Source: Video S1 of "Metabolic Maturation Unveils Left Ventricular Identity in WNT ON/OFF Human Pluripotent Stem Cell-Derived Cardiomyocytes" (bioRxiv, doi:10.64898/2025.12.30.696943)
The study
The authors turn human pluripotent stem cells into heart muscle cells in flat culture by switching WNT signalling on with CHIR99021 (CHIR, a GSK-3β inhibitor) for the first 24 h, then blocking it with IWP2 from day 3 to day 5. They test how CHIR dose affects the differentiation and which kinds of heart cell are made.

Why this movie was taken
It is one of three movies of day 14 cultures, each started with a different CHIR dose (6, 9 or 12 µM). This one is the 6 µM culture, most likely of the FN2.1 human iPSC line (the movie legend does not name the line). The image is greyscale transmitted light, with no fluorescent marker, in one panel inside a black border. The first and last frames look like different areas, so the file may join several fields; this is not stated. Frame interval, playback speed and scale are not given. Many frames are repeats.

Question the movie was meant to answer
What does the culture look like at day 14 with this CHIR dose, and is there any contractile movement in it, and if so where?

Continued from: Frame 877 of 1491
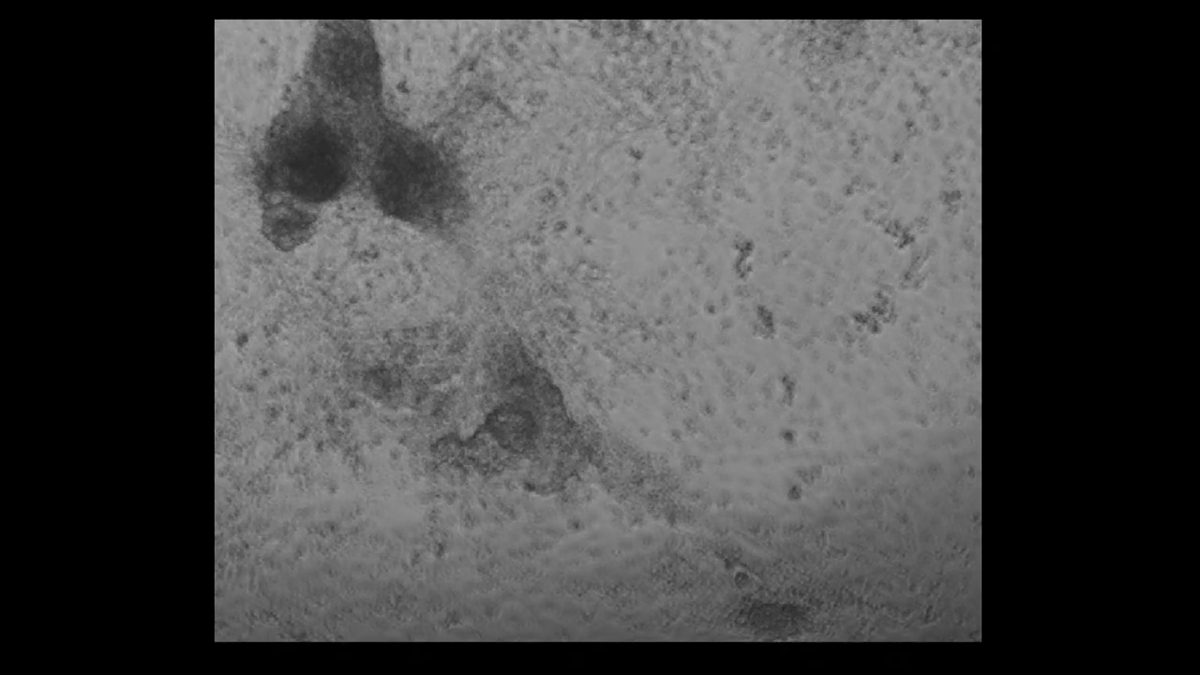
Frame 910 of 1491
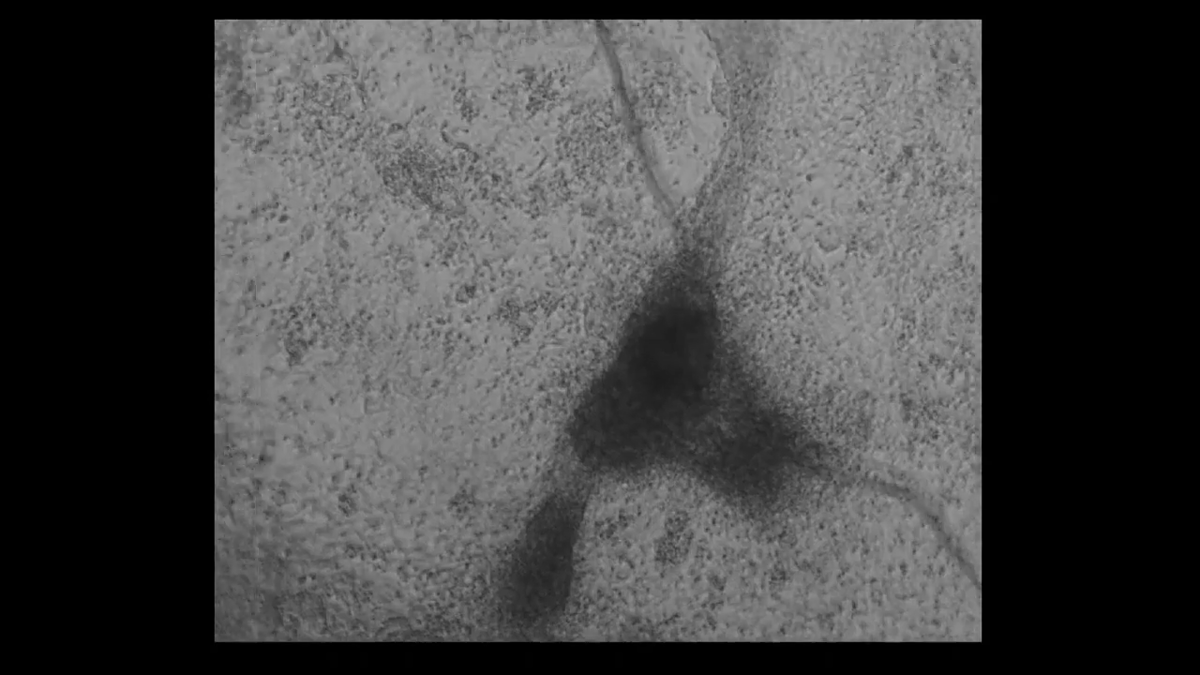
The culture shows a new, sixth region, where cells have condensed further into a linked network: a thick mass with a side lobe, an oval satellite joined by a narrow neck, and cords running out across a thin, grainy layer. Cells pulling through actomyosin, cadherin junctions and shared matrix probably drew the sheet into these nodes and cords. The two cords that meet at the mass's apex differ: one is thin and, where focus is sharp, consists of fine parallel strands, while the other is broad and runs into another elongated, dark thickening, as a bridge between two nodes would. Their continuity with tissue also makes a scratch less likely for the similar cord in the fourth region, without excluding it.

In other work, beating cardiomyocytes often form such nets, but stromal cells build them too. On the way in, the view paused briefly over the thin cord, the visible edge of the mass and a paired, diffuse thickening; none showed clear shortening and recoil. The larger displacements carried all landmarks together, as stage travel would. The side lobe, satellite and far cord have only just come into view, so their beating is untested.

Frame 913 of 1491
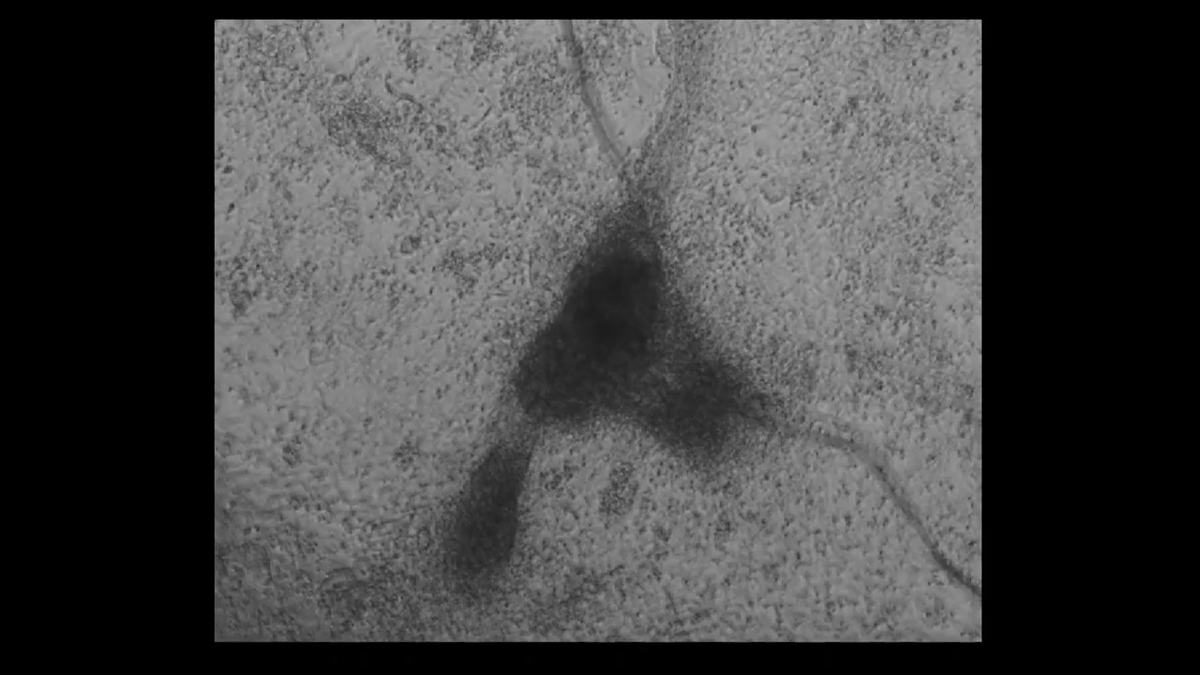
The tissue network shows no sign of contracting in this very short interval. The main mass, side lobe, oval satellite, cords and distant loose cell patches all shift in the same direction by nearly the same amount, so this is continued stage travel. A beat in the mass would be expected to narrow its gap to the satellite or tug the cords at its apex, but those spacings hold. A few moments taken during travel are a weak test, so beating here stays open.

The side lobe's tip draws out into fine streaks that run into the far cord, which supports cells or matrix being aligned by pull along that junction. Yet the cord then curves across the thin layer, whereas a taut cable free between two anchors would straighten. It is therefore probably attached to the sheet along its length, or under only modest tension, which qualifies the earlier tension-cable reading.

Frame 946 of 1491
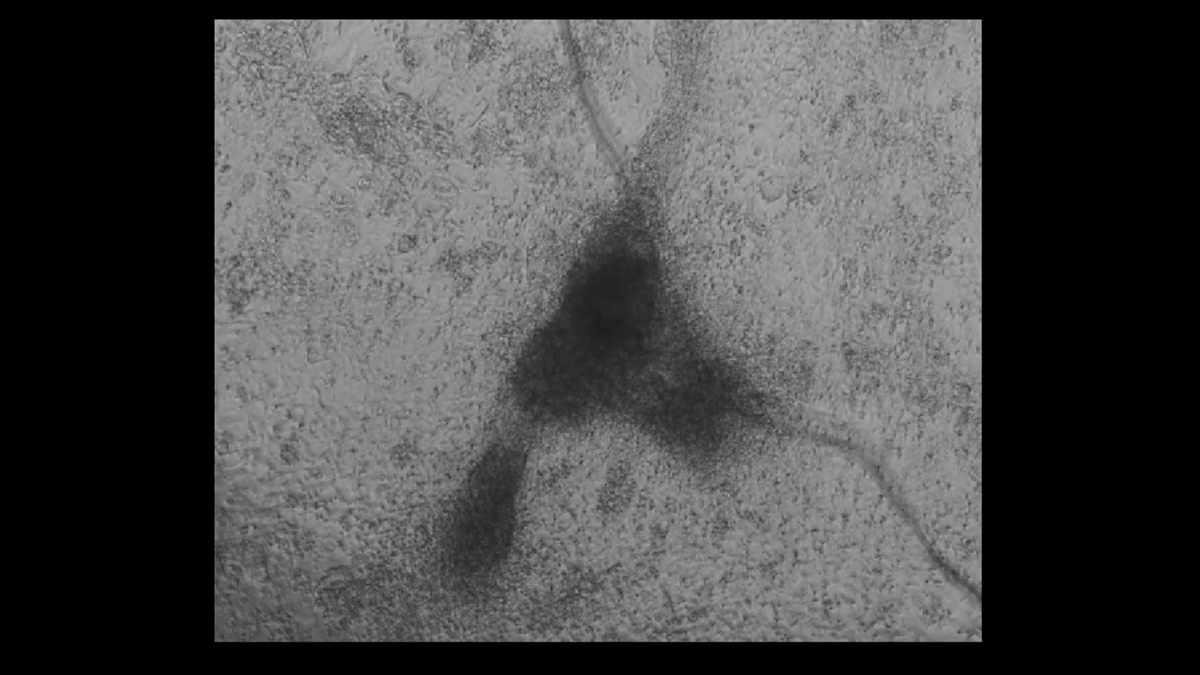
The network stays mechanically quiet now that the view has nearly settled, a better test of the side lobe, oval satellite and far cord than the earlier moments during travel. The satellite keeps its gap to the main mass, the side lobe does not draw inward, and the far cord keeps its curve instead of being tugged straight. Synchronously firing cardiomyocytes should disturb at least one of these links, so the network is probably held by steady adhesion and actomyosin tension. Any cardiomyocytes here may be too few, immature, electrically silent or too weak to move it.

The cell grain gradually becomes finer across the whole sheet, which fits refocusing. Small granular bodies then stand out along the flanks of the mass and satellite, while a loose patch on the thin layer beneath softens. This modestly supports tissue that slopes up from the sheet into multilayered nodes. Brief or weak twitches could still be missed.

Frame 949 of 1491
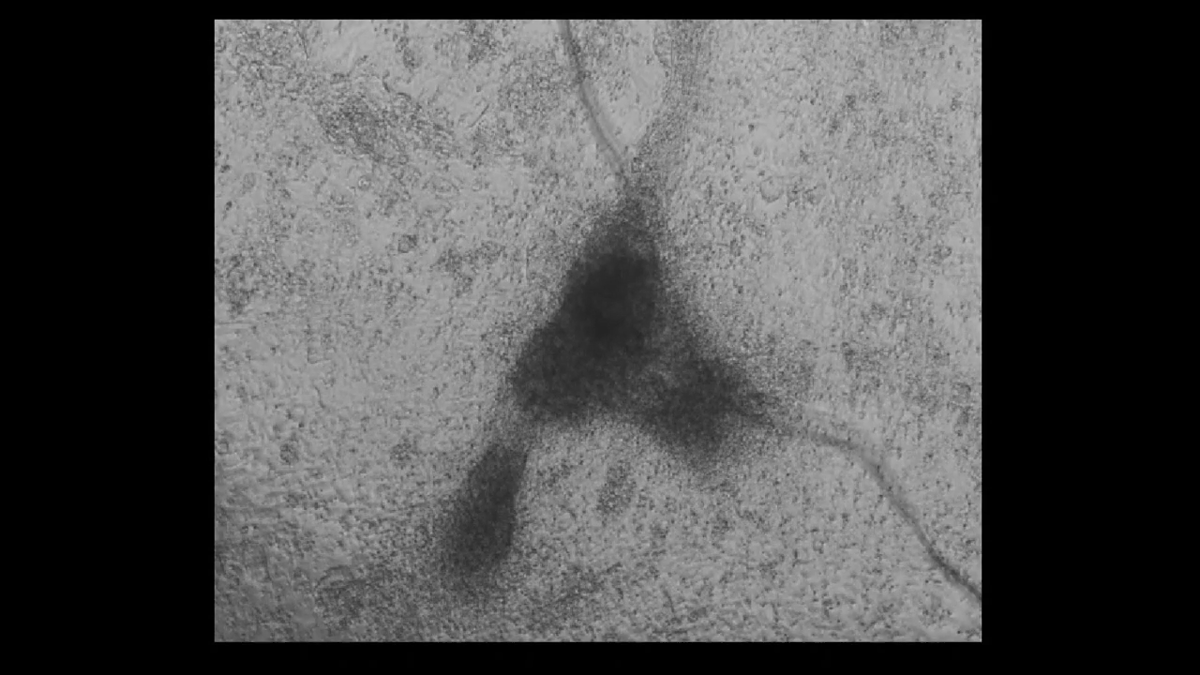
The network does not visibly contract over these three frames. The main mass, side lobe and oval satellite keep their outlines and gaps, both cords keep their curves, and the small bodies and ring-edged cell or vesicle on the thin layer beside the side lobe stay in place. The thin layer looks slightly paler with its landmarks unmoved, which fits a change in lighting or exposure rather than cells thinning or relaxing.

With stage travel now stopped, a twitch in the side lobe should have shown as a tug on the sheet at its flank, and none appears. That agrees with tissue held by steady adhesion and tension, but so short an interval could easily fall between two beats, so it adds little to the case against slow or occasional beating.

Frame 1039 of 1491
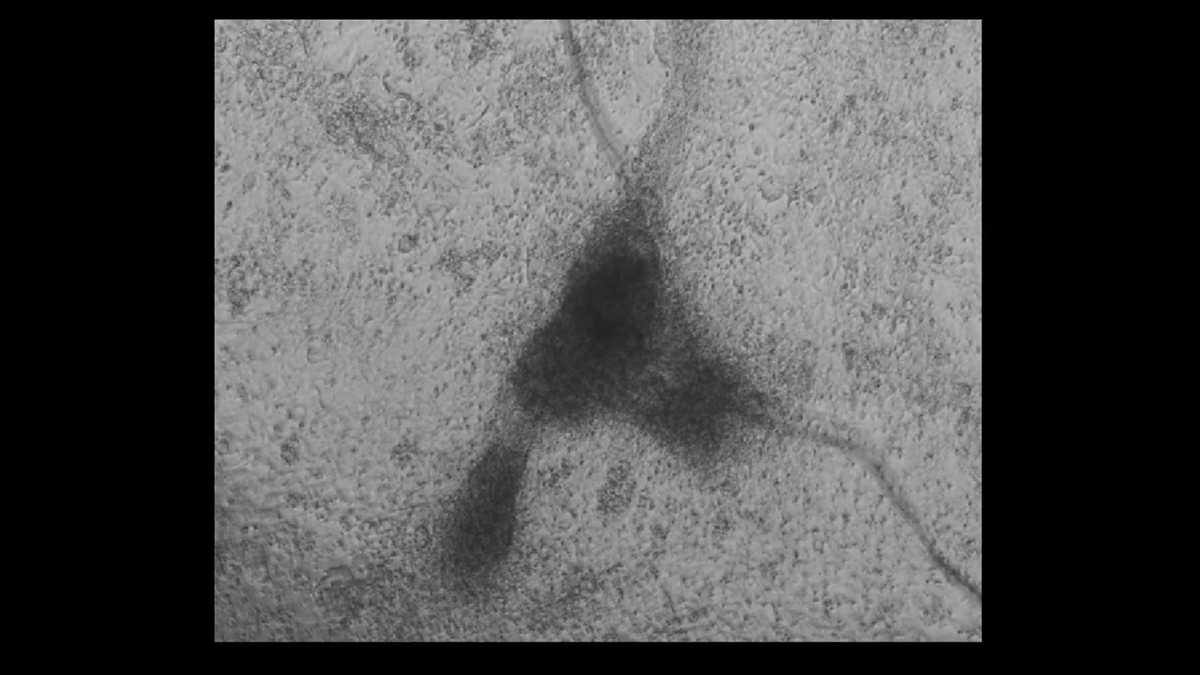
The network stays mechanically quiet through its longest steady view so far. The main mass, side lobe and oval satellite keep their outlines, the neck to the satellite does not shorten, and neither cord is tugged, even though the stage is now still enough for a modest pull to show. This is better evidence than the last few frames that the nodes are held by steady adhesion and actomyosin tension, with any cardiomyocytes too few, too immature or too poorly synchronised to move them. The sister 9 and 12 µM cultures beat about every 18 to 30 frames, so at similar playback about three to five beats would have fitted into this view. Only much weaker or rarer twitches could have been missed.

The one change is in focus: small rounded bodies sharpen across the thin layer, and a curved margin becomes clearer near the apex of the mass, all without displacement. The bodies are probably rounded cell tops or loose dead cells. The margin suggests that the apex contains a distinct rounded lobe or overlapping fold of tissue, which fits a multilayered node, but says nothing about its cell type.

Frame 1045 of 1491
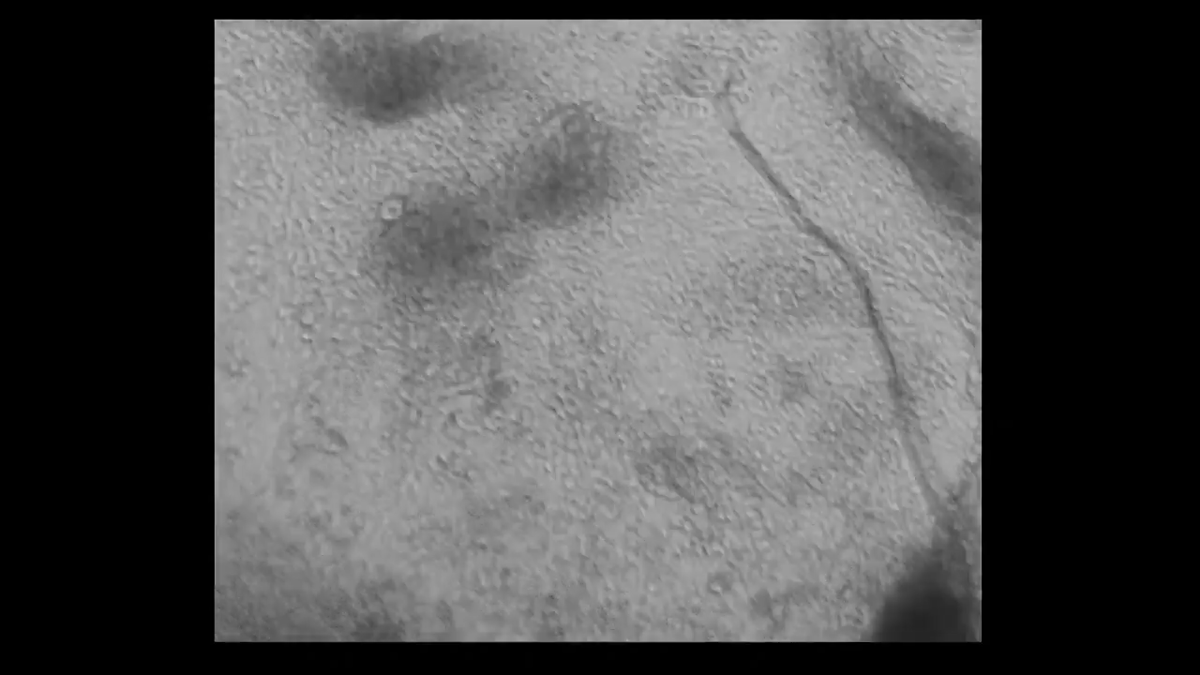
The thin apex cord of the network can now be followed to its far end, as the dish travels back over tissue that passed on the way in. The dense body at the edge of the view is probably the same main mass, because its apex, the thin cord and a loose grainy patch keep their relative positions. The cord bends partway along, then narrows and seems to fork into the sheet beside a small clump, without reaching a second large node. Cells or matrix probably anchor it there, spreading modest pull into the layer, which supports the earlier view that this cord is not taut between two masses. The broad apex cord differs, since it was seen to run into the elongated dark thickening that now lies beside the cord's far end.

The paired thickening and another dense patch nearby look paler than the main mass, so they are probably thinner. A small ring at the paired thickening's flank was absent there in the sharper earlier view, so it is more likely a loose floating body or a blur than a fixed cyst. The tissue is blurred by travel, so this moment does not test beating.

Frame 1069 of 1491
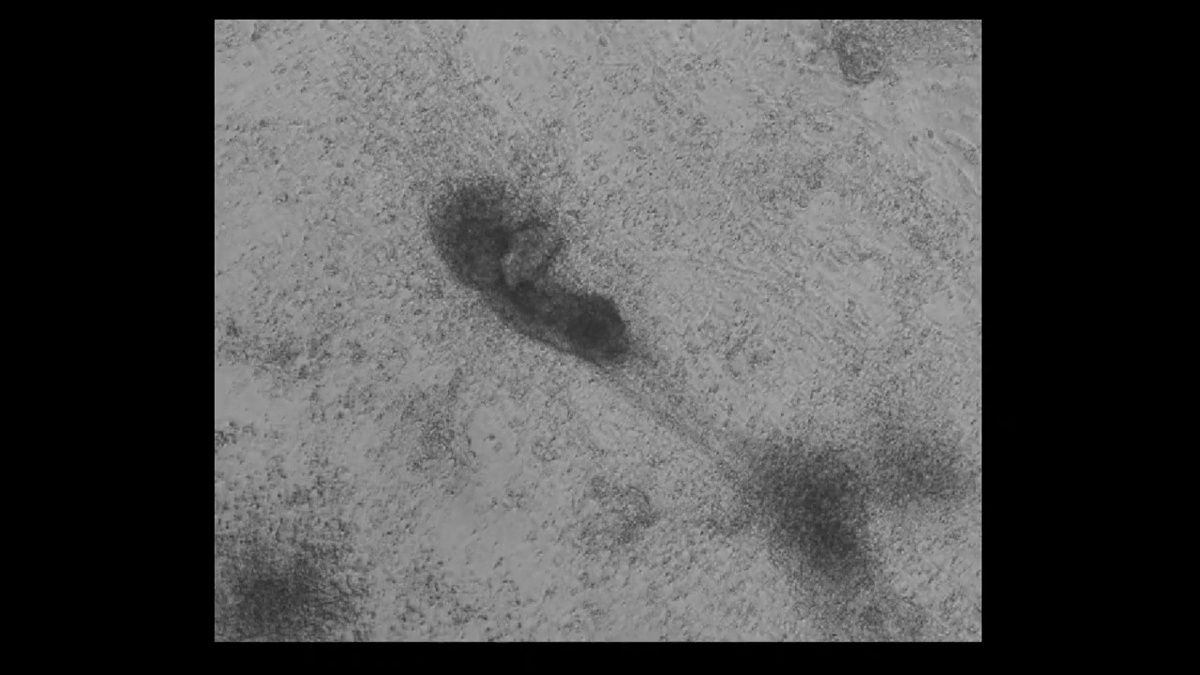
The culture now shows a more strongly condensed part of the sheet, where nodes form a chain. While the stage travelled, a dense mass, a diffuse thickening and another elongated mass passed in line; the view then settled on the first two. A nearly straight band of fine, parallel fibres or drawn-out cells joins them. Unlike the curved cord before, this straightness is what sustained pull between two anchors would produce, probably through actomyosin and shared matrix.

The mass bends around a paler, sharply bordered pocket, possibly a fluid-filled cyst or a fold of thinner tissue. Its dark lobes are probably thick, multilayered tissue.

Once settled, the lobes, pocket and band keep their shapes and spacing, so no beat is visible. The steady view is short, so slow or occasional beats could be missed. The paired thickening seen earlier has had only one brief pause to test it, too little to judge.

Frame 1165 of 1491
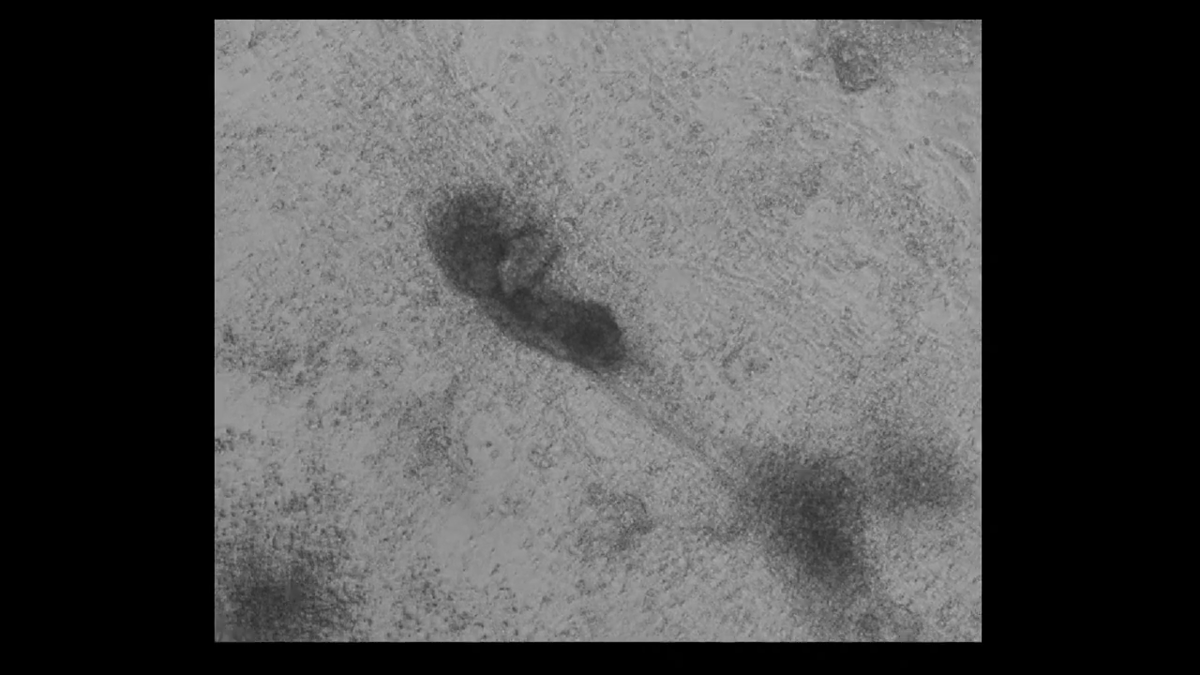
The chain of nodes stays mechanically quiet through a longer steady view, a better test than the brief one before. For nearly all of the interval the mass keeps its bent outline, the pale pocket does not change shape, and the straight band is not tugged. At the rhythm of the beating 9 and 12 µM sister cultures, and similar playback, about three to five beats would have fitted in. The nodes are therefore probably held by sustained actomyosin and matrix tension. Any cardiomyocytes here may be too few, immature, electrically silent or poorly synchronised to move them.

At the very end, the mass and distant patches shift together by nearly the same amount as the grain softens, which is the dish or camera starting to move. No recoil is seen.

Fine parallel streaks are visible throughout, beside and beyond the mass's other end, running roughly parallel to the band. Elongated cells or matrix are thus probably aligned along one axis on both sides, supporting the mass as a tension anchor. Both cardiomyocytes and stromal cells can align this way, and very weak or rare twitches could still be missed.

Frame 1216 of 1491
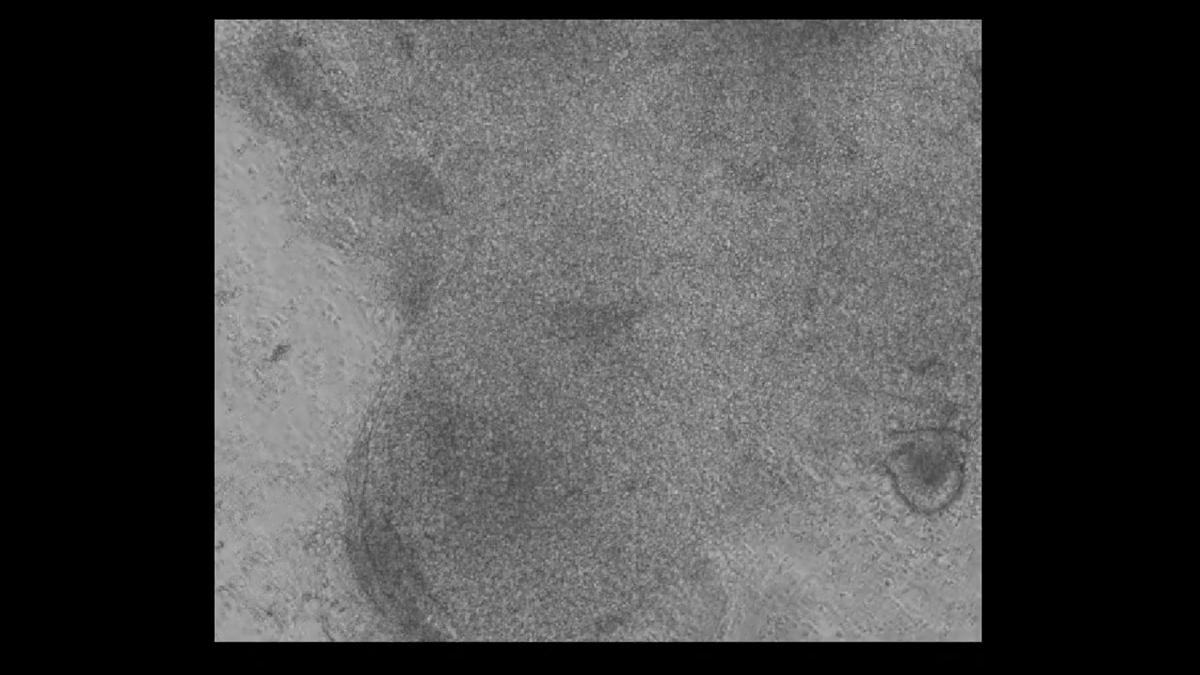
The culture here has built a broad, thick, continuous sheet instead of isolated nodes and cords. As the stage travelled out and then partly back, the same dark patches passed twice, so the dense tissue spans more than one field. Tightly packed cells, held by cadherin junctions, probably form several layers here, ending against a much thinner layer.

At one lobe, fine parallel lines follow an outward-bulging border. A free edge shaped by tension alone would usually bow inward between anchors, so this border is more likely a folded or rolled rim, or elongated cells wrapping tissue that resists their squeeze. The ring-edged body with a dense core near the sheet's thinner side could be a cyst or a cell knot.

During two brief settled views, patches, rim and ringed body kept their spacing, with no visible beat. A large, connected sheet could spread excitation through gap junctions, but these pauses are too short to exclude slow or weak beating.

